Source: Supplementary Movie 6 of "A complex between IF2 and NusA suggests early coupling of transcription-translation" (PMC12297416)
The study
The authors track single fluorescent molecules in living, growing Escherichia coli to study how translation initiation factors and initiator tRNA bind ribosomes.

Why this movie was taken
It shows the small ribosomal subunit (30S) itself, as a comparison for the tracked factors. The 30S carries a HaloTag (h6-MS2CP-HaloTag) bound to the dye JFX549, so bright spots are labelled molecules. Cells form a mini-colony on an agarose pad with rich medium at about 37 °C. Top: fluorescence (546 nm laser, 3 ms pulse per 5 ms camera exposure). Middle: phase contrast, used to find cell outlines. Bottom: fluorescence with outlines in orange and computed trajectories, fitted to two states, slow and fast diffusion. A related figure uses cyan and magenta for binding state; the colour key for this movie is not certain. Trajectories start only when a cell has at most one detected spot. Many file frames are duplicates; no clock or scale bar is visible.

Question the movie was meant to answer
How do single labelled 30S subunits move inside living cells, and does their motion change over time?

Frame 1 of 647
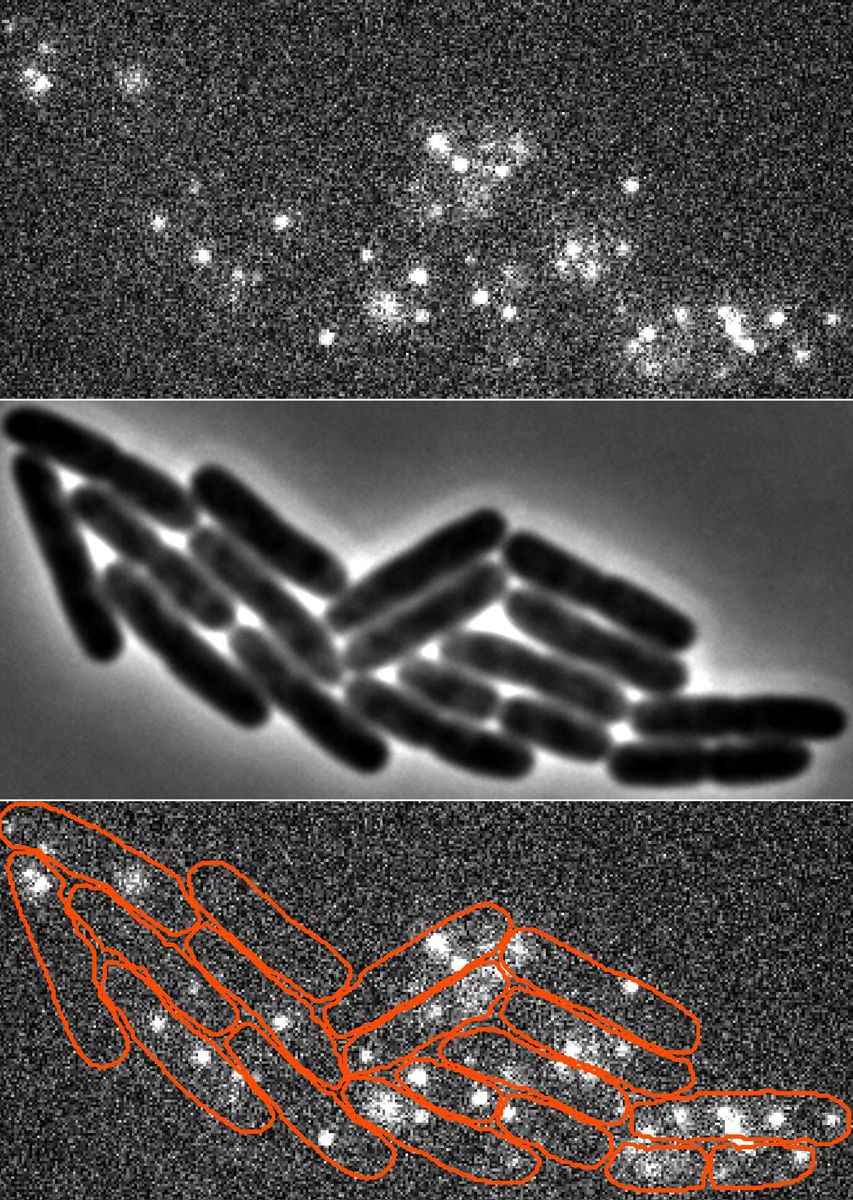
These rod-shaped E. coli are a growing mini-colony, and their ribosomes are cycling through translation. From other work, a 30S subunit finds an mRNA with the help of initiation factors and initiator tRNA, joins a 50S to make a 70S, elongates, often within a polysome, and is then recycled. More than 90% of 30S are mRNA-bound at any moment, with an average diffusion near 0.1 µm²/s against about 0.4 µm²/s when free [PMC8986856]. Polysomes are largely excluded from the nucleoid, while free subunits can enter it [PMC4488752]. Motion therefore serves as a proxy for engagement with mRNA. Here the MS2 coat protein fused to HaloTag-JFX549 marks the 30S by gripping an RNA hairpin built into helix 6 of its 16S rRNA. Only some subunits are labelled, so most ribosomes are unseen.

The cells look intact and proliferating: they are packed side by side, and several are pinched at midcell, one enough to be outlined as two daughters. Many 30S appear as compact spots, while others form hazier patches, probably out-of-focus or overlapping molecules. Even a free 30S should move only about 0.07 µm during the 3 ms pulse, too little to smear it, so haze alone does not mark free subunits; coat protein off the ribosome could. Several cells hold multiple labelled subunits, and no trajectories are drawn yet; photobleaching should thin the signal until individual 30S can be followed.

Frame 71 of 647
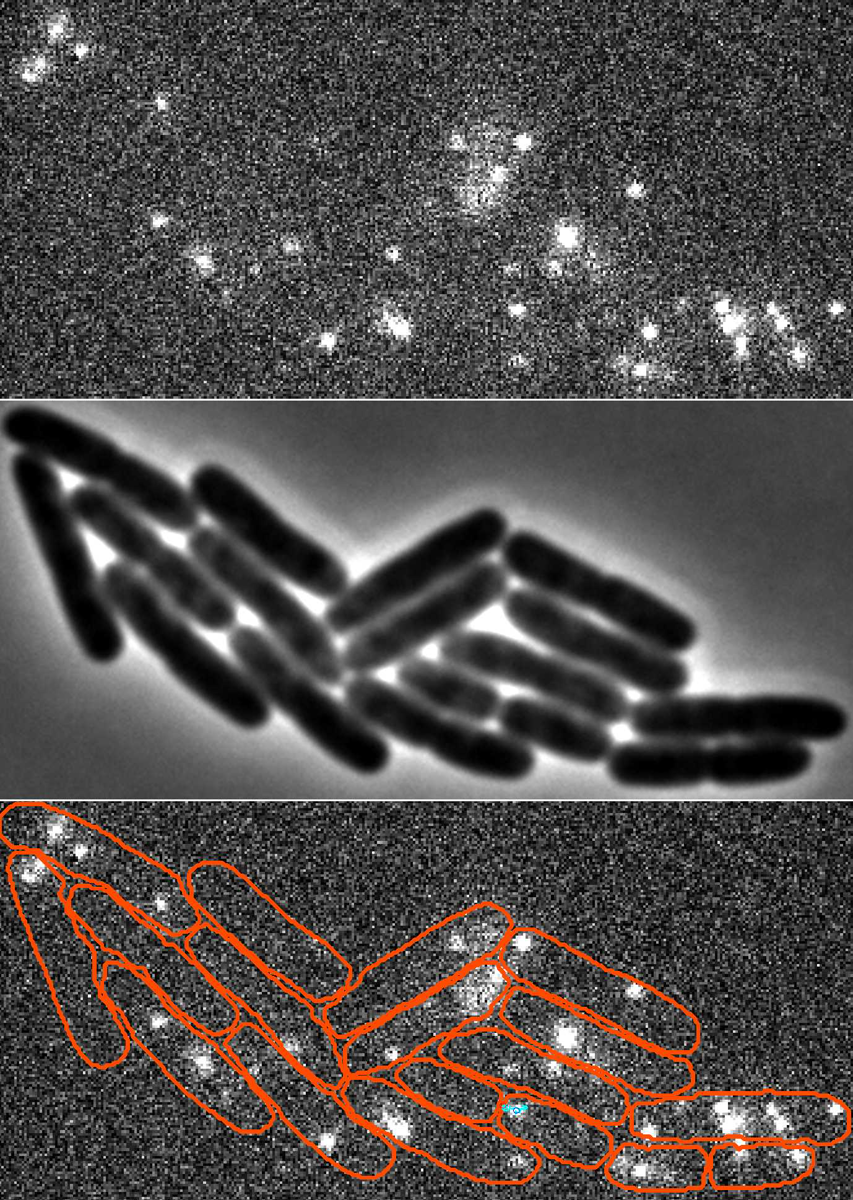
Many of the labelled 30S subunits behave as if held in something large. In several cells a compact spot stays within a small neighbourhood across the whole interval, for example near the outer edge of the upper right cell, where the 30S diffuses at only about 0.04 µm²/s if each distinct image is one 5 ms exposure and a cell is about 1.1 µm wide. That fits subunits engaged in 70S ribosomes or polysomes, though motion alone cannot prove they are translating.

Other 30S are more mobile. In the upper left cell a hazy patch gives way to a compact spot that moves about a cell width toward the inner pole, fades, then returns slightly back along the cell. This could be one free or loosely held 30S passing through focus, but different molecules could also explain it.

The short cell beside the first lasting track loses both its bright 30S spots, most likely through photobleaching. Its neighbour now carries a short tangle confined near one pole; an earlier track, in a cell on the left, lasted only moments. This is slow, local movement, as expected for ribosomes in the nucleoid-poor polar cytoplasm. The cell outlines come from a single still phase image, so they say nothing about growth, but growth is negligible over a fraction of a second.

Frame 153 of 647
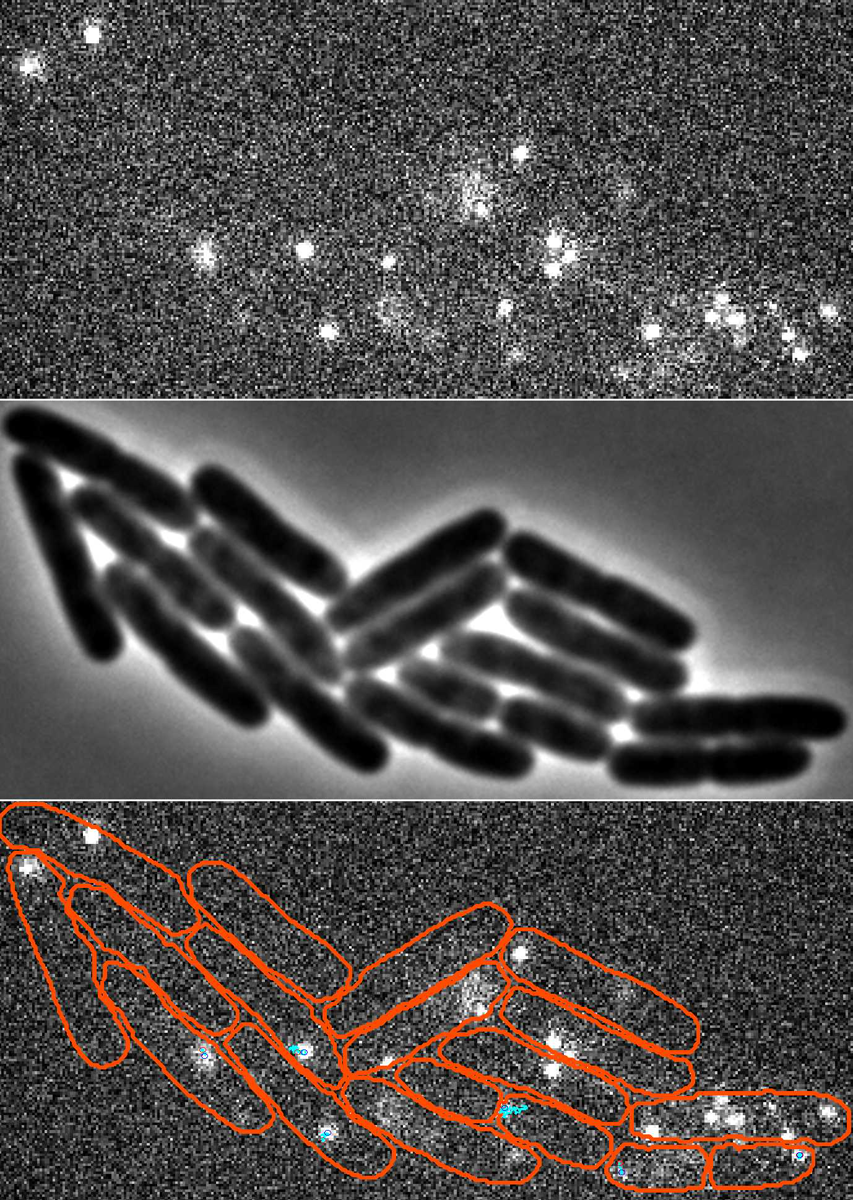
Most labelled 30S subunits that can be followed stay engaged with something large and move only locally. As photobleaching leaves fewer labels, trajectories now begin in more cells. In the two adjoining cells left of the colony's centre, each new track covers only a small patch around a compact spot. The first lasting tracked 30S has wandered a fraction of a cell width but remains near its pole. This slow drift is what a translating 70S or moving polysome would probably show.

A neighbouring cell behaves differently: its bright compact 30S signal spreads along the cell, briefly gathers, then spreads again and stays hazy. Several overlapping or out-of-focus 30S are the likeliest cause, because a free 30S moves too little within one pulse to smear; coat protein off the ribosome, which diffuses about a hundred times faster [PMC8986856], could. In one daughter of the lower pinched cell the signal shifts from the outer half to the division site, but its several labelled 30S cannot be told apart.

In and below the cell beneath the upper right one, a bright cluster resolves into about three 30S that remain close together. One lies beyond the shared outline, in the next cell, so the cluster is not one ribosome-rich region.

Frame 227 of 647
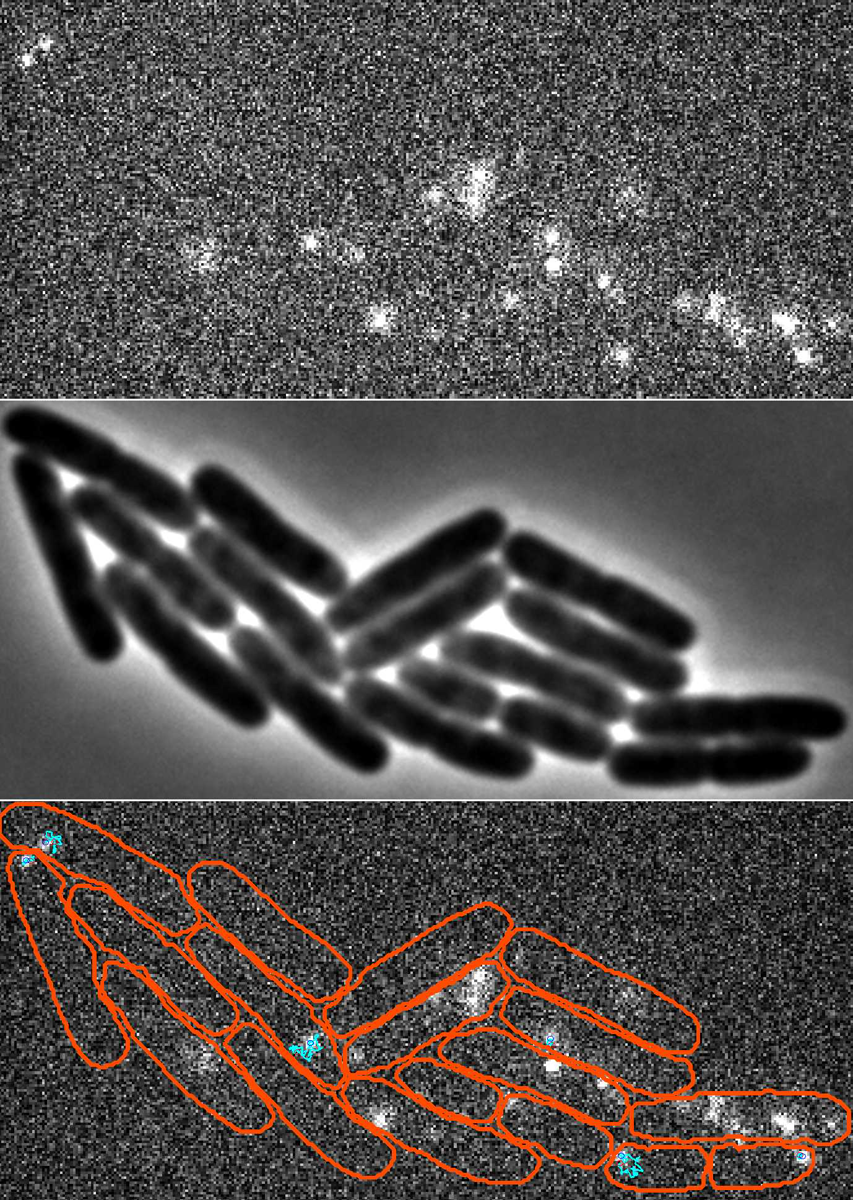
Most labelled 30S that can be followed remain held in something large, but one is clearly more mobile, and photobleaching exposes new single subunits. In the upper left cell, the inner 30S shifts about one cell width toward the pole early in the interval, then wanders back and forth there, blurring and sharpening, with a new track that begins to loop. Its apparent diffusion, about 1 µm²/s, is at least that reported for free 30S, so it may be off mRNA. The tracks left of the colony's centre and near the outer pole of the lower pinched cell also widen into tangles, up to nearly a cell width, faster than the stillest 30S; a loosely held carrier or brief freedom could do this.

The contrast is sharpest with the 30S at the outer pole of the other daughter, which barely moves (about 0.03 µm²/s), as expected for one locked in a polysome or tethered.

In the lower central cell, a long-lived haze gathers into a compact spot that persists. Refocusing or loss of an overlapping label explains this best; engagement of mRNA would change a 30S's motion rather than sharpen its image.

Two 30S near cell ends stay compact and then vanish abruptly, one with its track; bleaching is more likely than release.

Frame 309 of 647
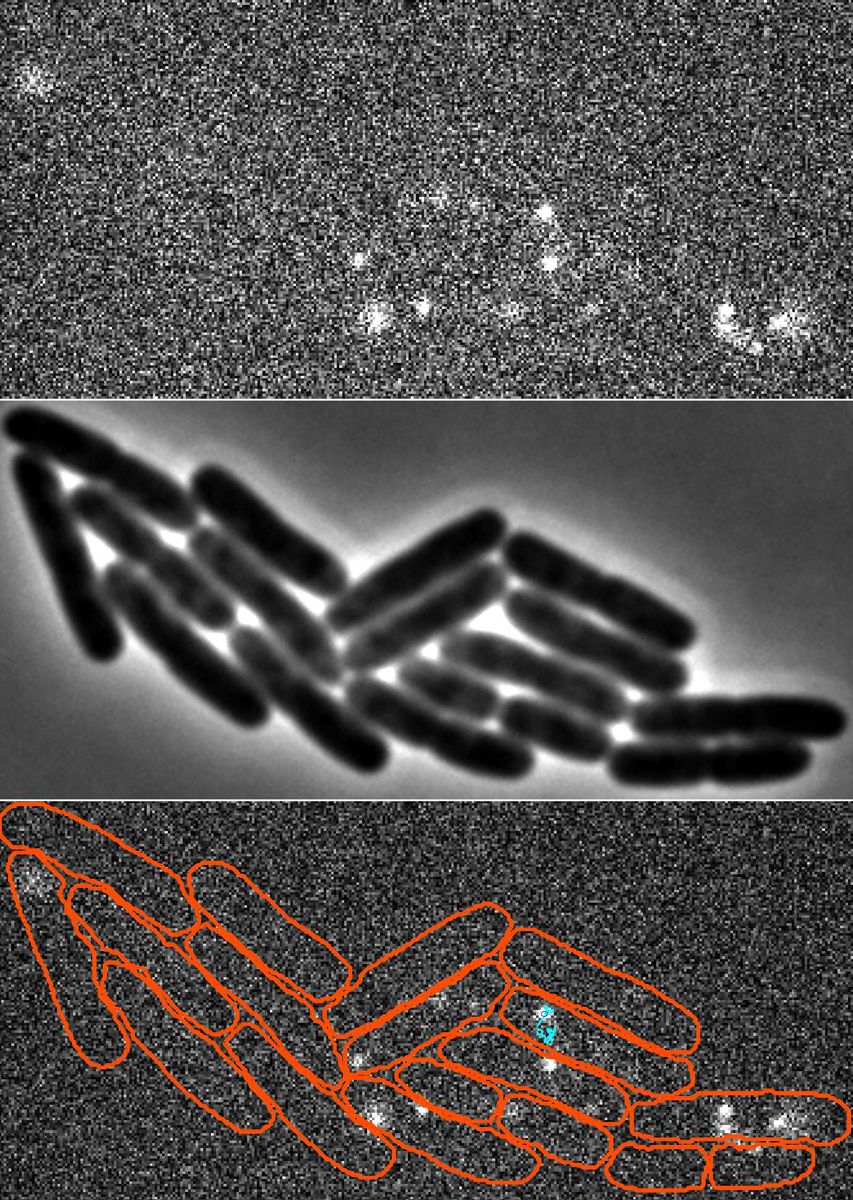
The 30S in the cell below the upper right one changes its motion partway through its track. It first jiggles in place at about 0.05 µm²/s, like a 30S in a 70S or polysome, then from about frame 285 takes much larger steps and crosses much of the cell's width, with apparent diffusion above 1 µm²/s, though from few positions. Its close companion across the outline stays near 0.04 µm²/s, so neither stage drift nor focus explains the change. Release from mRNA would look like this; a polysome coming untethered is another possibility. The overlay still draws the track entirely in the slow state.

The upper left 30S travels even further, moving from the shared edge about a cell width inward. It blurs, sharpens, and vanishes abruptly; a second, in one daughter of the pinched cell, blurs and becomes compact again while its track stays local, and then also vanishes. Blur alone is therefore weak evidence of release.

In the leftmost cell, a 30S drifts slowly away from the pole, then turns hazy in place and its track ends, most simply through defocus. The companion and other compact 30S remain slow. Shorter tracks thus reflect dye lifetime as well as ribosome behaviour.

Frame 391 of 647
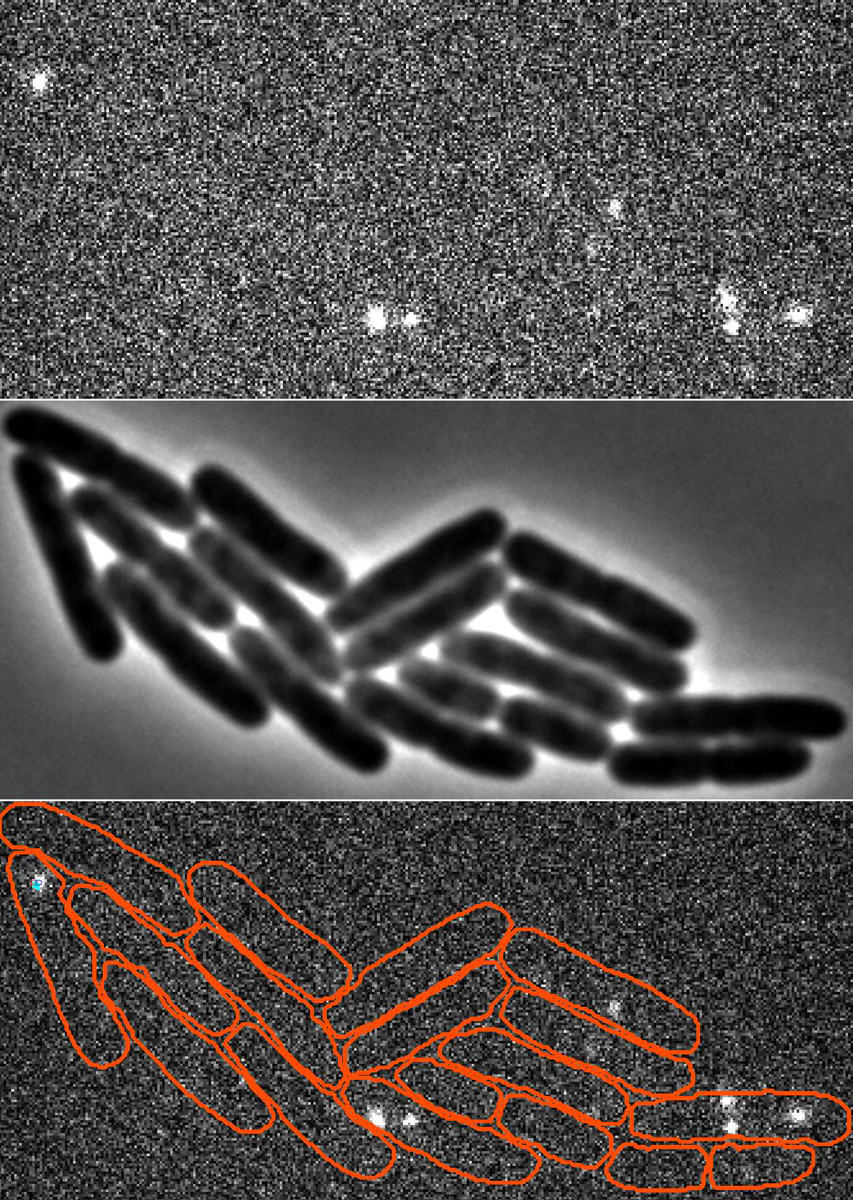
Most labelled 30S subunits that remain visible are held in slow carriers, and apparent appearances here look like focus changes. In the leftmost cell, the hazy 30S sharpens again almost where it blurred and stays compact near the pole, with a new, very small track. A freely diffusing 30S would probably have wandered off, so defocus is likelier than release, though a brief release and recapture cannot be excluded.

The 30S that had roamed across its cell keeps moving in large steps, then vanishes from a compact spot along with its track, probably by bleaching. Its companion next door has disappeared too; faint haze lingers in that cell, but it was already there, so it is no proof of release.

In the upper right cell, a dim 30S becomes a compact spot. Faint haze has sat at the same place since the bright 30S there was lost, so it more likely came into focus than newly engaged mRNA.

In the lower central cell, two 30S lie close together and behave differently: the brighter scarcely moves at all, as if tethered, while its dimmer neighbour shifts about and blurs and sharpens. In the rightmost cell several 30S also persist close together. These remain untracked.

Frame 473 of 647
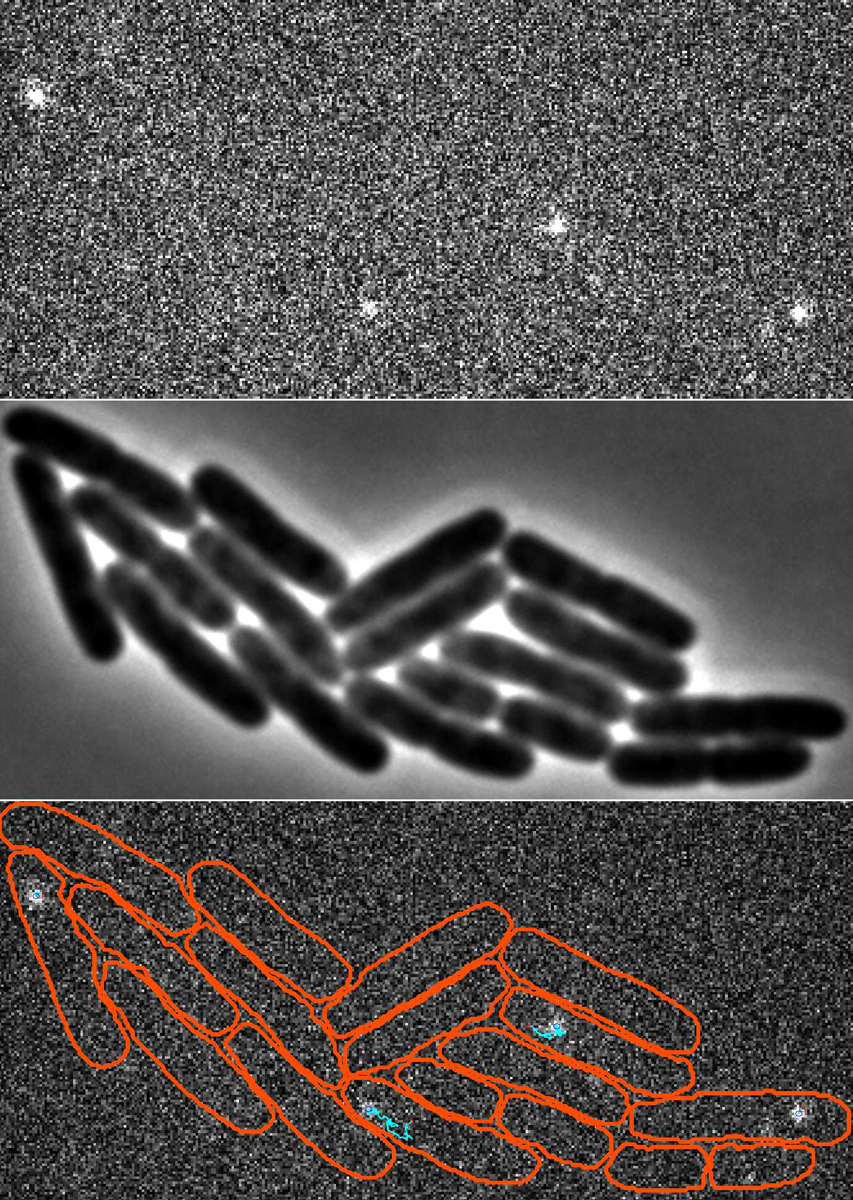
Photobleaching has turned crowded cells into single-molecule ones, and two 30S also appear abruptly. In an upper cell that had shown none, a bright compact 30S comes on in a single step near one pole at about frame 405, scarcely moves, and is gone just after frame 465. At almost the same time, in the cell below the upper right one, a compact 30S lights up within a few images, close to where the roaming 30S had vanished. Both look more like dyes leaving a dark state, or molecules entering focus, than fast 30S captured on mRNA.

In the lower central cell the brighter 30S disappears early. Its dimmer neighbour then moves about a cell width along the long axis, drawing out its track. Most of this takes roughly 0.1 s, too quick for a 30S in a typical 70S or polysome at 0.1 µm²/s, so it may be free, though random motion can look directed over so short a path.

The rightmost cell loses its inner 30S stepwise, leaving one compact, slow 30S near the outer pole, now tracked, with a haze beside it that is probably a second 30S. The dim 30S in the upper right cell fades. The leftmost 30S blurs and resharpens in place again, which fits defocus rather than release.

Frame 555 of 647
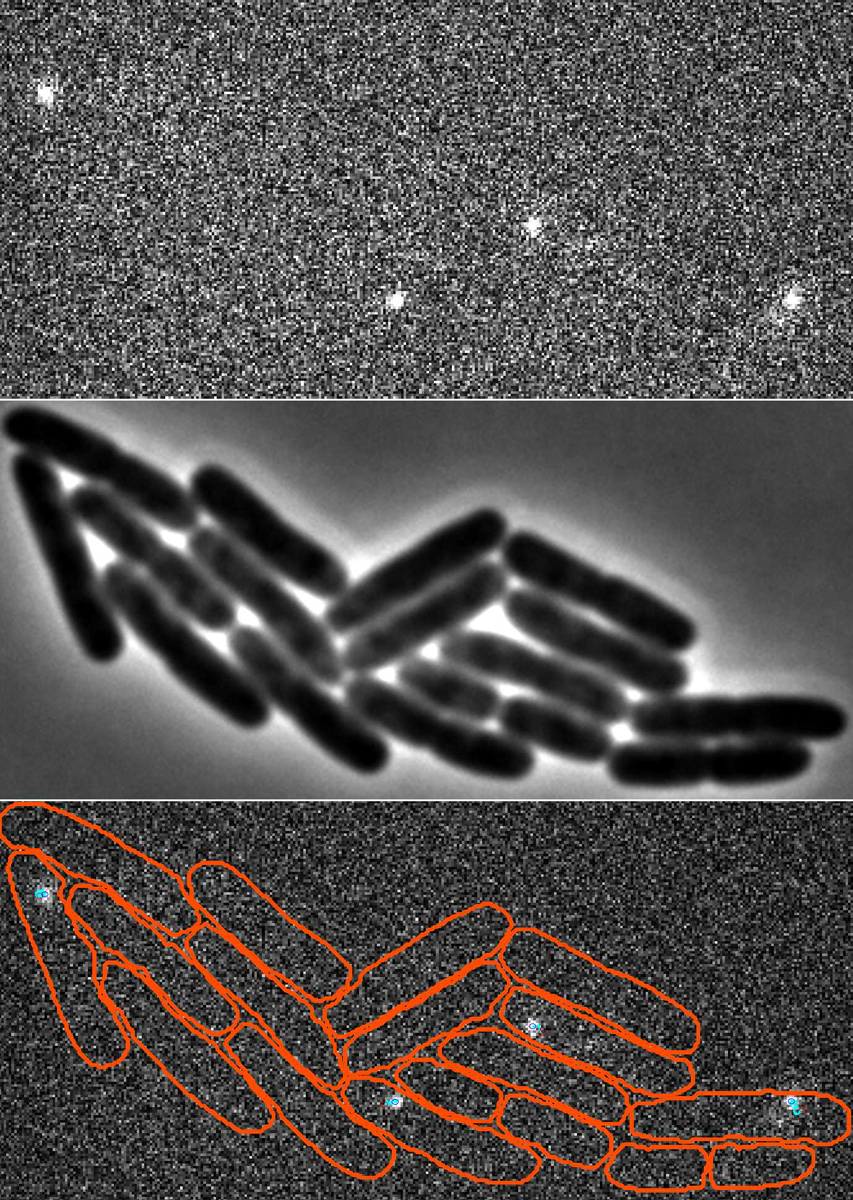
One labelled 30S slows down while the others mostly stay near where they were. In the lower central cell, the 30S that had crossed about a cell width blurs, then sharpens partway back toward its starting region and settles under a new, tight track. Its apparent diffusion has dropped to roughly 0.1 µm²/s, about a tenth of what it was during the crossing, and the reversal argues against directed travel. A free 30S engaging mRNA and joining a 70S would slow in this way, though a crowded or tethered position could too, and the gap while it was blurred means it may not be the same molecule.

In the cell below the upper right one, the 30S twice blurs and sharpens again close by. Movement along the optical axis is the likeliest cause, since a free 30S would not smear within one pulse and the leftmost 30S, confined near its pole, has blurred in place before. The rightmost 30S beside its hazy neighbour stays slow.

Brief compact spots near the shared edge of two central right cells and in a lower right daughter cell fade to haze, showing that weak, defocused or mobile 30S remain.

